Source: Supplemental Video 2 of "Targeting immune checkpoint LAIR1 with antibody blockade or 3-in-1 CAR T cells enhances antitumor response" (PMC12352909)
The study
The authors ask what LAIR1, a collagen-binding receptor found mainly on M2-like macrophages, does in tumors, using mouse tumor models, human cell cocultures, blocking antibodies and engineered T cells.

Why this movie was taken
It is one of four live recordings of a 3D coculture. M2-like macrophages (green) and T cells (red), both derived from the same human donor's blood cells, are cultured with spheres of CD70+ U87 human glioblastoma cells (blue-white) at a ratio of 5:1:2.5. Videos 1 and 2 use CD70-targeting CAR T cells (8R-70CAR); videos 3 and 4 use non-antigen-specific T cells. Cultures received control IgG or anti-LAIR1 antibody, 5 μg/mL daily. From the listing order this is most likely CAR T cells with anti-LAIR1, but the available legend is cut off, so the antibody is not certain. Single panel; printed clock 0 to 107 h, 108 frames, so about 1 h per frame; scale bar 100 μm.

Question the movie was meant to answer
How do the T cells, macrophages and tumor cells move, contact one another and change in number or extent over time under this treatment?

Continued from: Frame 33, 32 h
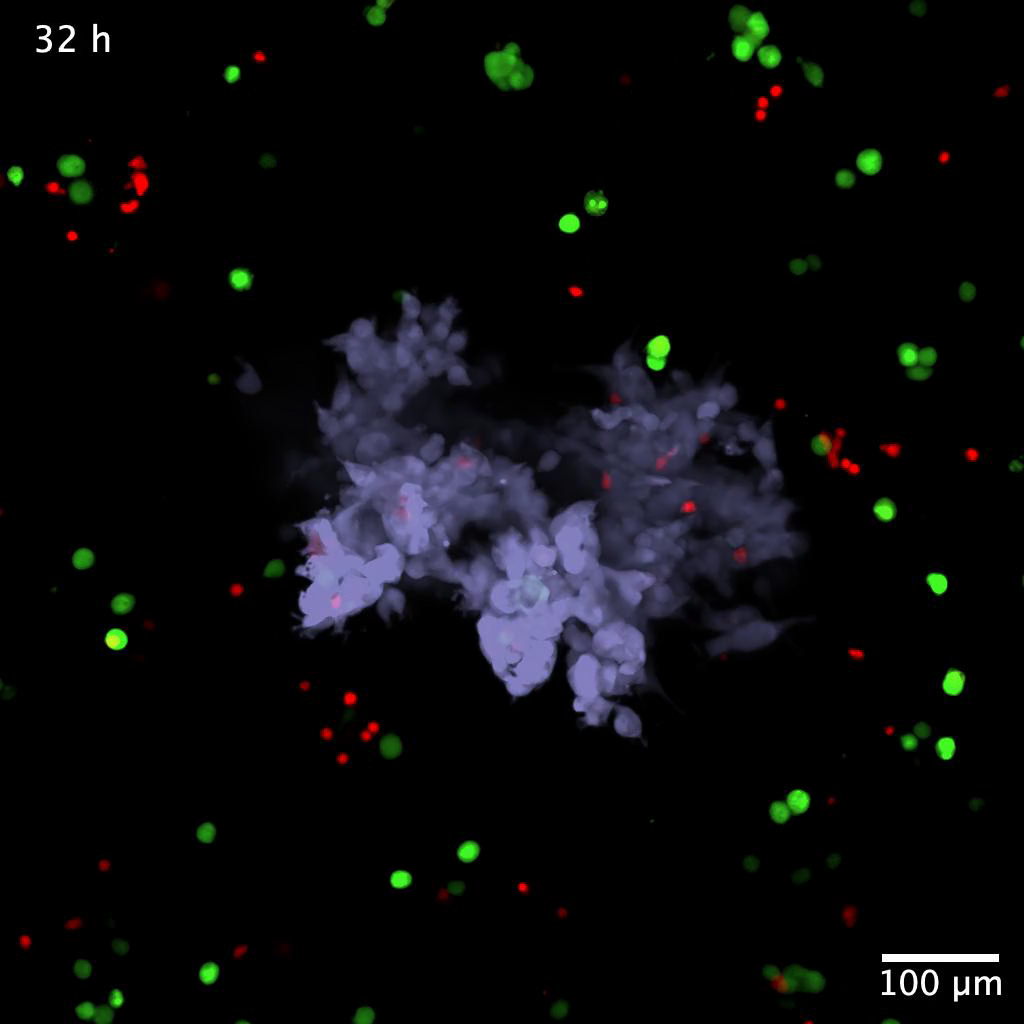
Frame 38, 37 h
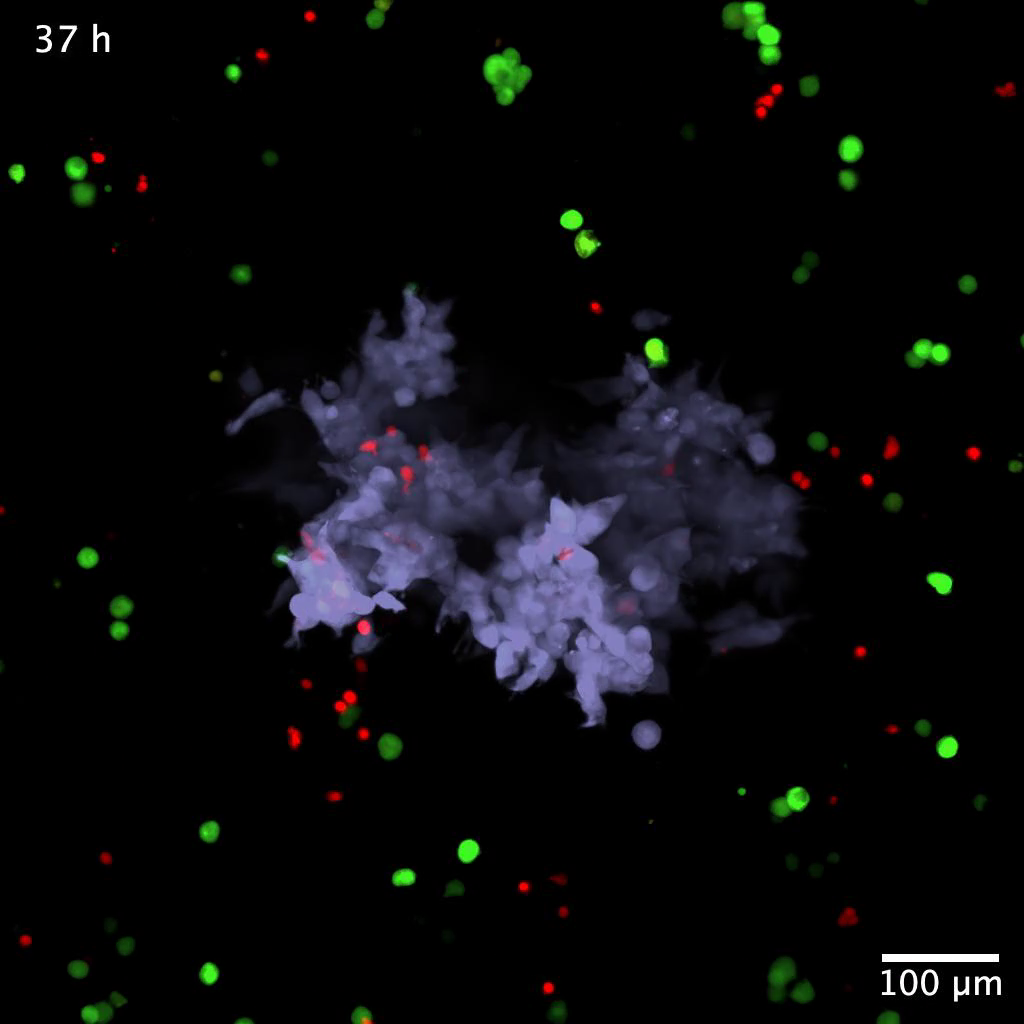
The T cells are redistributing across the tumor, without accumulating further, while U87 cells keep spreading. About ten T cells still lie on or beside the mass, but the upper-right lobe empties from about seven to one or two. Signals on the upper-left tissue increase from 35 h, with four there by 37 h. The group below the left lobe loosens by 37 h as one T cell appears at the lobe's lower edge, possibly recruited from it. If these are CAR T cells, CD70 contacts may be mostly short.

The teardrop-shaped tumor cell, with a T cell close by at 33 h, rounds up by 35 h and by 37 h is detached but intact. Another smooth cell rounds up at the right margin near T cells at 36 h. Mitosis or early killing could explain both. The central lobe's pale patch fades, and its clump opens into distinct, pointed cells, so it is not collapsing. An elongated cell extends from the upper-left margin, widening the tumor to about 490 μm. A macrophage now touches the left lobe.

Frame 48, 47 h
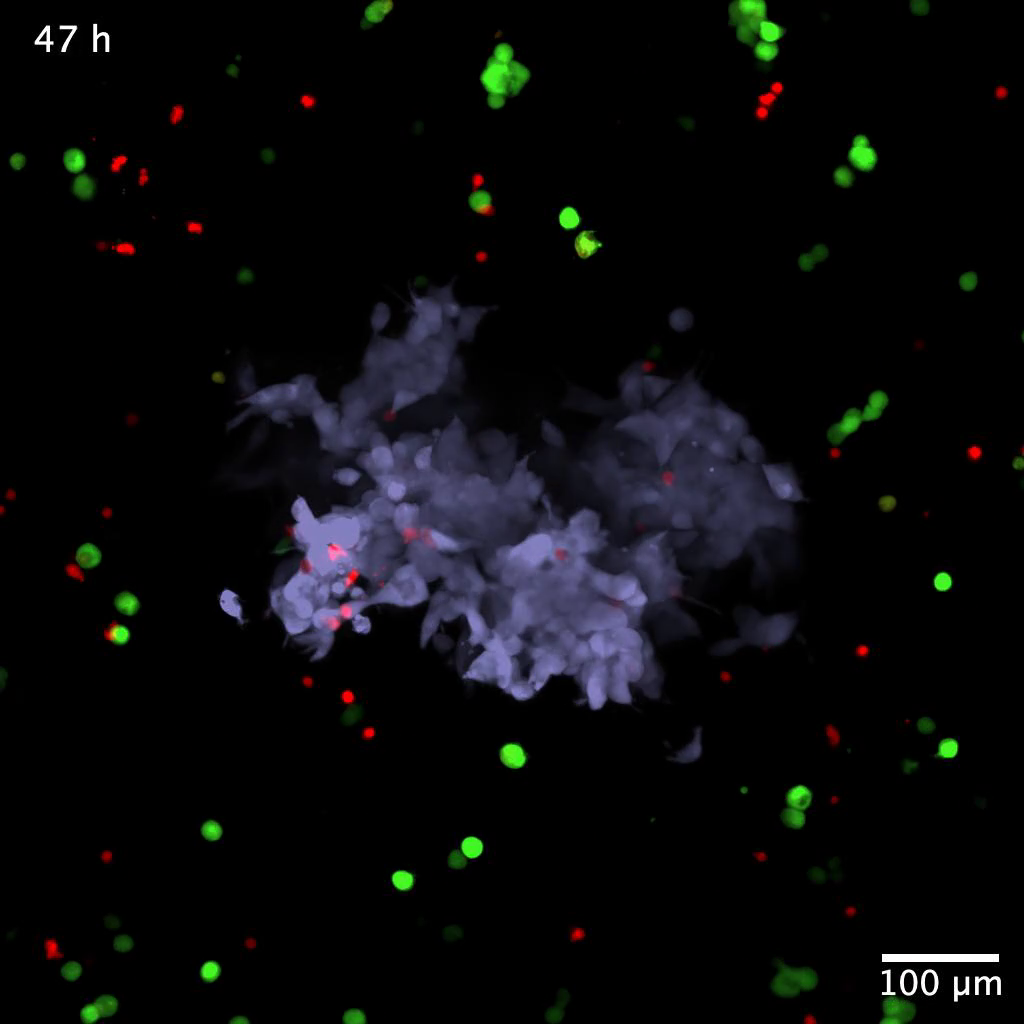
The T cells are now concentrating on the left lobe, and single U87 cells there seem to break up, the clearest spatial link yet between T cells and tumor damage. Several T cells collect under its lower edge at 39–40 h, then overlie the lobe from 42 h, reaching about six by 47 h, at least partly by recruitment from the group below. The lobe contracts into a blocky mass with a granular edge by 44 h, and a granular body sits at that edge at 45 h. By 47 h gaps open between rounded cells, and small round bodies with a granular one lie among T cells at its lower right. CAR-triggered apoptosis would fit, but synapses are unresolved and earlier contraction of this lobe reversed. A speckled but tapered cell detached to the left still looks alive.

Elsewhere the tumor persists: the central lobe flattens into a broader sheet, and total width stays near 490 μm. The detached round cell below becomes crescent-shaped by 42 h, so its rounding was not terminal.

One macrophage keeps touching the left lobe's outer edge. The macrophage at the upper-right tip becomes irregular and fades, perhaps leaving focus or dying. Other T cells gather among the upper-left macrophages, and one or two stay beside a macrophage above the tumor from 39 h, so not all are drawn to the target.

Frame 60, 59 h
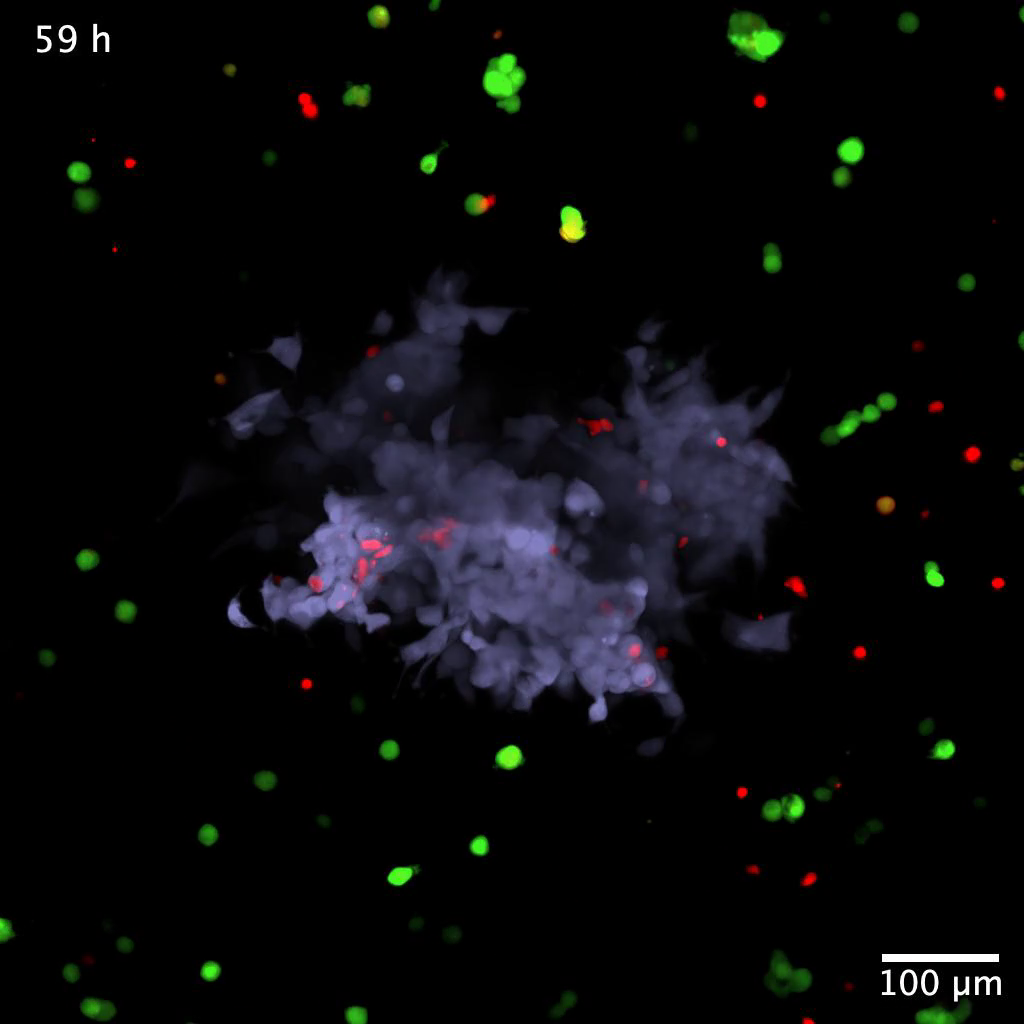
The T cells are holding on to the left lobe, the most sustained engagement so far, yet the U87 tumor still resists collapse. About five T cells stay there throughout, several stretched out between tumor cells at 49 h and again from 54 h, probably squeezing or crawling along them. The granular and small round bodies beside them are largely gone by 49–51 h, consistent with one or two cells having died and dispersed. The other tumor cells round up by 53 h, with small bright specks among them, and then pack together again. The tapered outlier rounds briefly at 56 h and stretches out again, so it is alive.

T cells also gather at the lower-right edge, where one rounded tumor cell carries small T-cell-label specks from 55 h. Meanwhile, the central cleft fills and upper-left cells separate outward, so spreading or proliferation may offset losses.

Away from the tumor, T cells thin out, especially at upper left. The two tiny T-cell-label fragments there were already present at 32 h, so they do not show that these cells died; leaving is at least as likely. One ragged macrophage above the tumor gains T-cell-channel signal steadily, without a T cell seen against it, which favors rising autofluorescence in an ailing cell over uptake. Its neighbour moves over it at 57–59 h, perhaps to engulf it.

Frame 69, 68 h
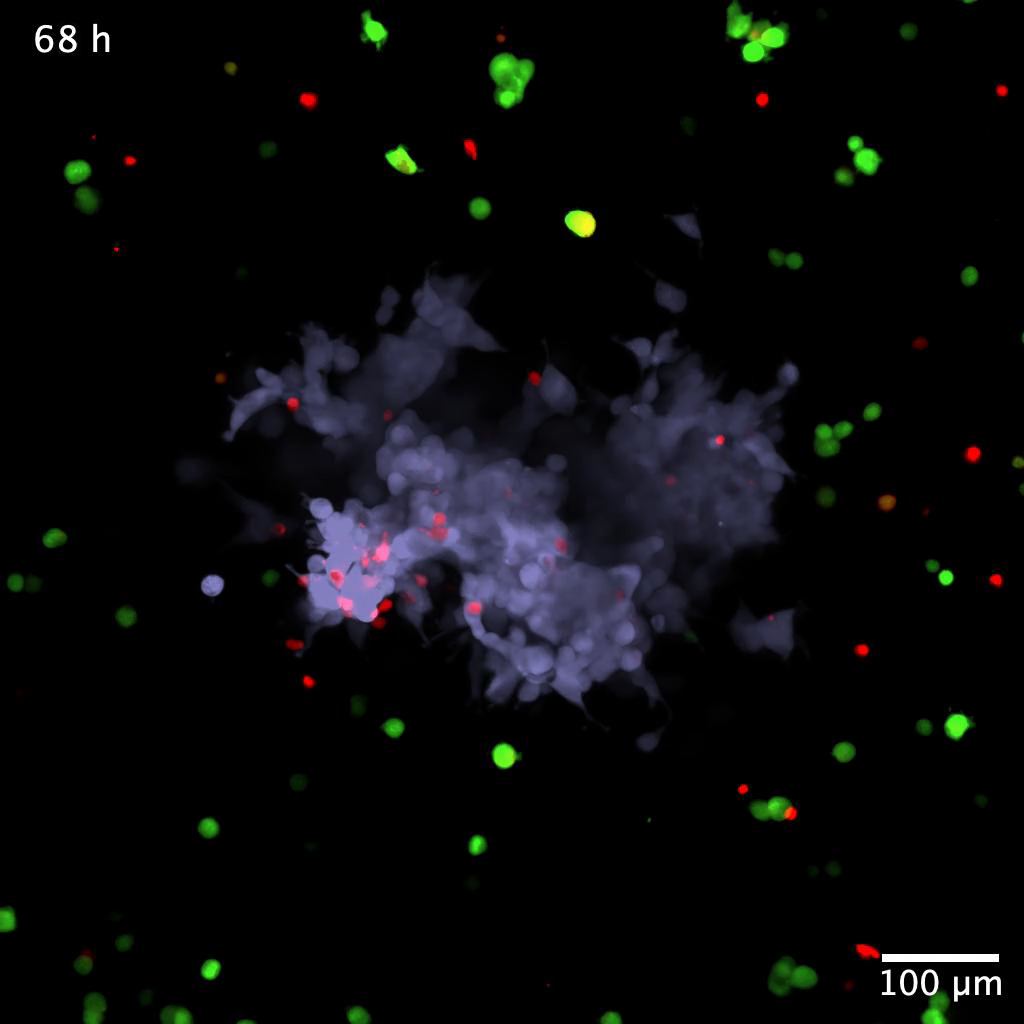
The T cells are intensifying their hold on the left lobe, and a tumor cell elsewhere now visibly breaks apart. T-cell signals on or around that lobe rise from about five to roughly ten. Several gather beneath it from 63 h, so recruitment contributes, though division could add to it. One T cell lies stretched between tumor cells at 64–65 h, probably squeezing through. The U87 cells there become rounder and brighter, the tapered outlier is a speckled, detached sphere by 64 h, and a cleft opens toward the central mass. Loss of adhesion during CAR-driven killing would fit.

At the lower-right edge, several tumor cells are round by 63–64 h. The one carrying T-cell-label specks keeps them for about ten hours. At 66 h a granular cluster lies in its place, a small remnant is left at 67 h, and it is gone by 68 h. This strongly suggests apoptosis after long contact with a T cell or its fragments, although no synapse is resolved.

The tumor still resists: upper-left cells knit together, and tapered cells migrate out from the upper-right lobe. A dim macrophage settles beside the left lobe, but most stay outside. On the upper-right lobe one small, round T-cell body sits almost motionless throughout, and more than half of the T cells outside the tumor now also keep their places.

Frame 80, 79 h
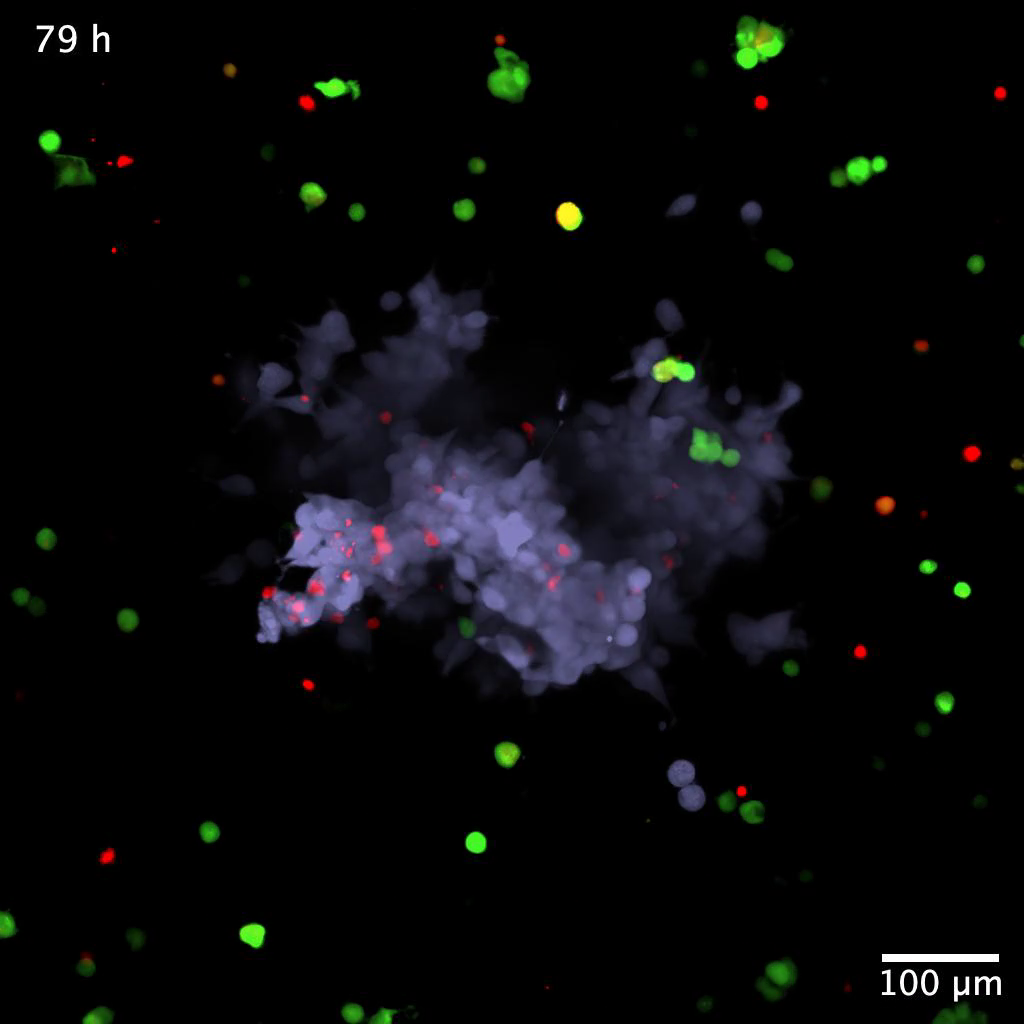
The macrophages are now joining the tumor, until now mainly a T-cell contact zone, and they seem to clear a spent T cell there. A macrophage group beside the upper-right lobe reaches its edge at 71 h and lies over it by 72 h, so it crawled in together. The small, round T-cell body that had sat on this lobe since 59 h is overlapped by a macrophage at 72 h. At 73 h it is gone from its place and one macrophage of the group carries T-cell signal, which fades by 75 h. Engulfment of a dead or dying T cell fits best, though stacking in depth is possible. Two brighter macrophages also settle on the lobe's upper edge, and both groups persist. Tumor penetration and any LAIR1 effect are unproven.

The T cells keep hold of the left lobe, whose U87 cells open into strands by 72 h and stretch downward. At the tip, a rounded tumor cell with T-cell signal on it from 75 h turns granular and ragged at 78–79 h, consistent with apoptosis. The lobe still broadly rejoins the central mass, so the 68 h cleft closed. Small T-cell specks there could be fragmenting T cells or thin processes.

Another T cell stays near tapered tumor cells in the upper cleft; by 79 h only a thin bright sliver remains, from killing or migration. Two tumor cells come into view below the mass at 76 h, already separate, and round up against each other.

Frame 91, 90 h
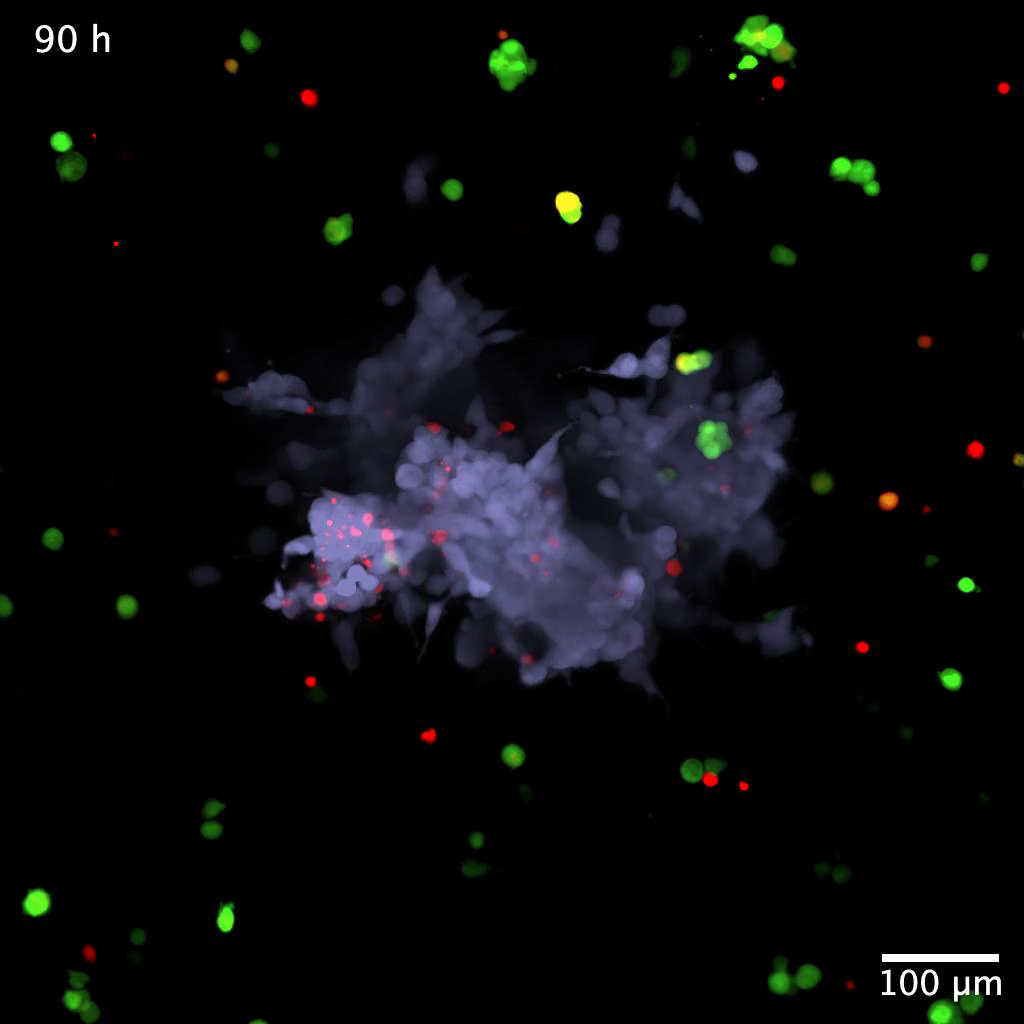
The immune cells have probably made their clearest kill so far, with T cell and macrophage at the same target. Below the mass, the abutting U87 pair becomes one elongated body whose end touches a macrophage at 81 h, and it draws back into a ball at 82 h. A T cell lies over it at 83 h as its outline turns ragged. Macrophage label overlaps the tumor body at 85–86 h, a lobed remnant shows at 89 h, and by 90 h only macrophages and T cells are left. The shape change began before that T cell arrived, so the trigger is uncertain. CAR-triggered apoptosis followed by macrophage clearance would fit, but the body also fades in and out of focus, so a tumor cell could have left the plane.

The granular tip of the left lobe is gone by 80 h, completing that cell's probable death. A macrophage below the central cleft at 79 h probably crawls upward, as macrophage signal overlies its junction with the left lobe from 84 h and stays. In that lobe, T-cell signal breaks into many small round specks by 90 h, favoring T-cell fragments, possibly inside tumor cells, over thin processes.

The tumor nonetheless persists at about 490 μm. The left lobe compacts, the central mass flattens, an upper-right cell extends a long process beside macrophages, and a single outlying cell above becomes a pair, probably by division. The sliver in the upper cleft disappears by 83 h.

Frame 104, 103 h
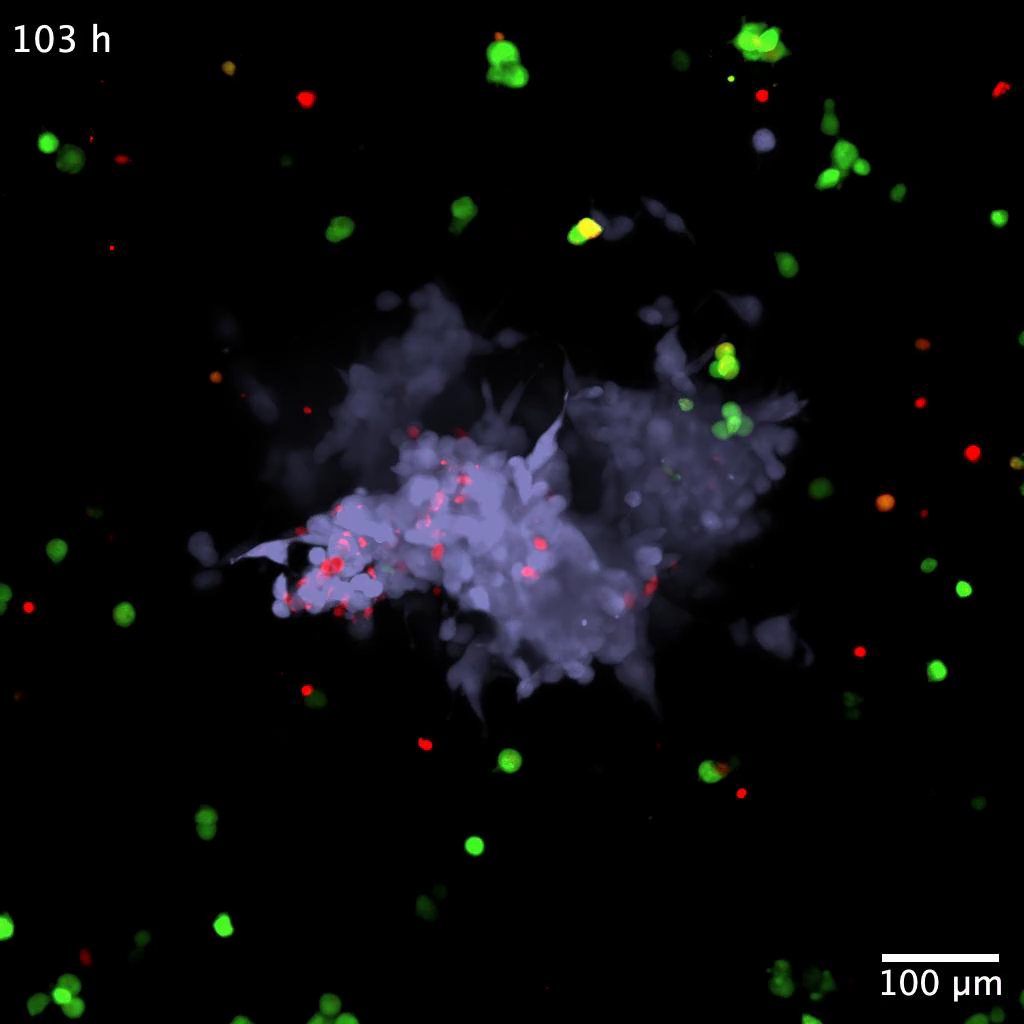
The T cells are now divided between an engaged group in the tumor and an idle group outside it. T-cell signal spreads from the left lobe into the central mass, with a string of signals at its upper left by 99 h and others near its middle, while a cluster builds along the left lobe's lower edge. Crawling inward, or division there, could expand this reach. About two thirds of the T cells outside keep their places within 10 μm over 13 h, where only about a tenth did at 19–32 h. They may be exhausted, undernourished or dying.

A tumor cell at the lower-right edge of the central mass, under T-cell signal from about 97 h, breaks into bright round bodies at 101 h. Two remain at 102 h and none at 103 h, while T cells stay beside the gap. This is another probable apoptosis at a T-cell contact, away from the left lobe.

The U87 cells still hold elsewhere. The left lobe joins the central mass more broadly and extends a long tapered process by 103 h, and the mass keeps its footprint. The upper-left tissue dims and loses its outer arm, through retraction, death or focus. T-cell specks persist in the left lobe, so fragments there are not quickly cleared.

The macrophages remain loosely attached: the brighter cells at the upper-right edge leave by about 97 h and similar ones return by 102–103 h. Signal at the left-lobe junction fades by 103 h, so that occupancy was not permanent.

